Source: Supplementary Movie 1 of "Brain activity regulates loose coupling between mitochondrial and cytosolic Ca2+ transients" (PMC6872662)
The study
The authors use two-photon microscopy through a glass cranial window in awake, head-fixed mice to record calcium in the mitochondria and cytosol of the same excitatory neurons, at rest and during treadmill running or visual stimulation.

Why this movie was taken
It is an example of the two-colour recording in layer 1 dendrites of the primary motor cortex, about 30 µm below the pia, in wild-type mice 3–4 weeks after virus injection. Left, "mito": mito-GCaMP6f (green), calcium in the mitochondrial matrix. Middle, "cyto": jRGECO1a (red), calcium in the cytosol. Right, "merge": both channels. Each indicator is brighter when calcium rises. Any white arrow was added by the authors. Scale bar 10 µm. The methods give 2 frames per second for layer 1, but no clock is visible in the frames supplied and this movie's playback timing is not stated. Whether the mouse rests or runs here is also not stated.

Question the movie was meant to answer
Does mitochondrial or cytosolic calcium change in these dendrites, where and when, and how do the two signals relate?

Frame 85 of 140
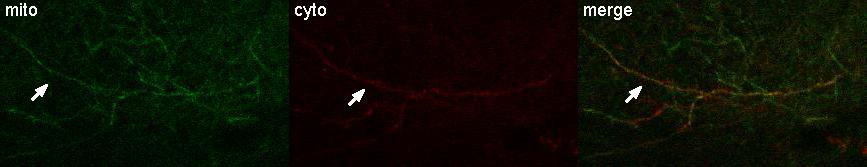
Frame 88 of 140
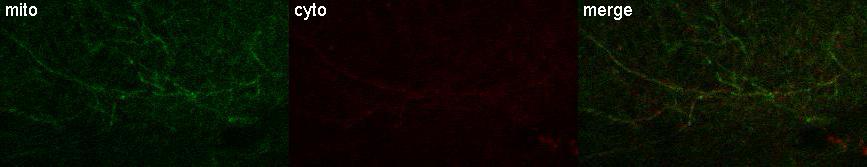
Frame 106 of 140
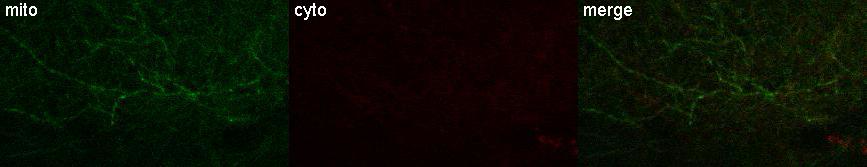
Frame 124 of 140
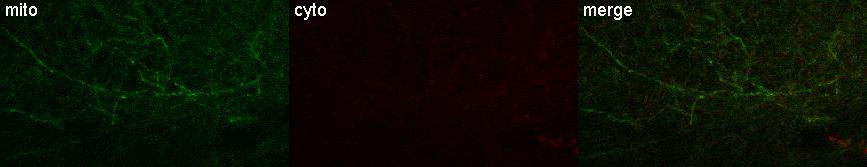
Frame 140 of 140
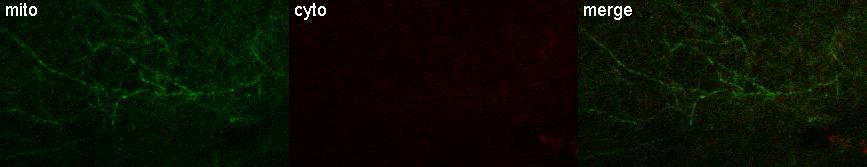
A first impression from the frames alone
The matrix signal does not decay, and may keep strengthening after the cytosol is empty. Seen: the mitochondrial line stays at about twice its earlier contrast to the end, with no cytosolic refill visible after frame 93; on the contact sheets it looks at least as strong around frames 96-116 as at frames 84-85. Known: matrix efflux is slow, but GCaMP is also pH-sensitive and can saturate. Inference: a plateau rather than slow exponential decay could mean near-blocked efflux, saturation, continuing hidden uptake (for example from ER), or matrix alkalinization. The late strengthening is a visual impression and could include focus drift.

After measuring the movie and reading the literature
Dendrite's mitochondrial calcium stays high after brief trigger
After one short burst of calcium, mitochondria along one dendrite jump to about 1.6–2 times their earlier contrast and stay there for the rest of the movie, which is a response type the paper already describes; a further rise could not be shown.

Do mitochondria in one layer 1 dendrite hold their calcium after the cytosolic burst ends, and do they keep gaining more? The tests that would settle the cause (a pH or low-affinity sensor in this cell, exchanger block, longer recording) cannot be run on these files.

The hold is real, in 4 of 4 segments of one dendrite during one event. After correcting a slow sideways drift, contrast steps up at frame 84 and stays at least 1.5 times base to frame 140. The cytosol peaks at 84 and 87, has a small bump at 93, then shows no above-threshold event. Seven structures without a cytosolic response change only x0.92-1.08 across frame 84, against x1.62-2.11 in the dendrite. Four earlier cytosolic events produced no matrix step.

Further strengthening is not established. Raw contrast climbs by 31% of the step, but the unconnected structures climb too. Normalised, the change is -4% (-31 to +27%), and 0 of 4 segments rise detectably. Ordinary decay with time constants up to 200 frames would have been detected; 400 frames would not. 'Plateau' therefore means no measurable decay for about 28 s, if the stated 2 Hz applies.

Several measurements cut against a simple plateau. Of two lower-left segments activated at the same moment, one lost 71% of its step and the other could not be read. With nine controls the branch drifted down after frame 95. Single controls disagree strongly. In Movie 2, registered and ring-subtracted, one soma stays raised but loses about a third of its step, and another sags before levelling. Supplementary Fig. 4 shows somatic matrix signals mostly decaying.

The source paper already reports the behaviour. It names a plateaued class, shows it in Fig. 2, counts it at 29% of dendritic events in Supplementary Fig. 2, and finds over three quarters of matrix events lasting at least 60 s. Its mean dendritic plateau even creeps up. It suggests balanced or shut influx and efflux and uses mito-pHtomato against a pH origin. Slice and culture work agrees that matrix calcium can outlast the cytosol by tens of seconds.

My reading is a plateaued event from the paper's known repertoire (about 65%), with a slow regular event cut short as main rival (about 25%). Blocked efflux, dye saturation and hidden ER supply are all untested. Nothing new remains beyond a measured trace of this dendrite, so interest is low.

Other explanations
Event class: (1) slow 'regular' decay cut off by the movie's end, about 25%: for, a check (tau 400 missed), a check, and the declining neighbour; against, tau up to 200 frames disfavoured. (2) Hidden staircase from the cytosolic peaks at 87 or 93, about 5%: left shaft 17.4, 18.9, 17.7 in frames 86-90, 91-95, 96-100, not separable from noise.
(3) Focus or registration drift as cause of the step: under 3%; responders x1.62-2.11 versus x0.92-1.08 in seven controls. As cause of the apparent strengthening: about 75%; controls rise to 1.10 on average, but unevenly.
Mechanisms that could flatten the trace (not exclusive, none tested): (4) dye saturation, about 15%; pixel saturation excluded, raw rise modest, and a soma in Movie 2 steps further from a raised level. (5) Matrix alkalinization as the main signal, about 5%; authors saw no analogous mito-pHtomato events, and the summed Movie 3 signal stayed 29.9-32.7, although single segments were too noisy to test. (6) Continued ER supply, under 10%. (7) Shut or balanced influx and efflux, the authors' view.

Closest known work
Nearest: PMC6872662 (opened, the source): same indicator, layer and plateau class. Nothing is left as new except a quantified trace of this one dendrite.
PMC8906805 (opened): cortical slices, mito-GCaMP6m; small responses decay in under 1 s, large ones stay high for tens of seconds (tau2 about 28 s), tau >10 s in 7/10 apical dendrites. Same: matrix outlasts cytosol. Differs: evoked, slice, decaying.
PMC13538658 (opened): cultured pyramidal neurons, dendritic matrix tau about 40 s versus 20 s in axons, lower dendritic NCLX, ER-dependent uptake. Same: slow dendritic efflux. Differs: culture, exponential decay.
PMC13039255 (opened): notes decay can last tens of seconds, citing others; axon initial segment.
PMC8172942 (not opened, abstract only): NCLX as efflux determinant.

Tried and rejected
Drift, repeated frames and pixel saturation as cause of the step: rejected. Raw strengthening: present, but not beyond unconnected structures. Two of nine first controls were co-activated and were removed from normalisation, then reported separately because one declines. Single-control normalisation: inconsistent, so pooled with resampling. Authors' arrow is present only in frames 84-87, so it cannot make the plateau. First Movie 2 boxes were unregistered; one had a spike matching an arrow, confirmed at frames 104-106, so they were replaced by a check. Movie 3 single segments: too noisy for a step test.

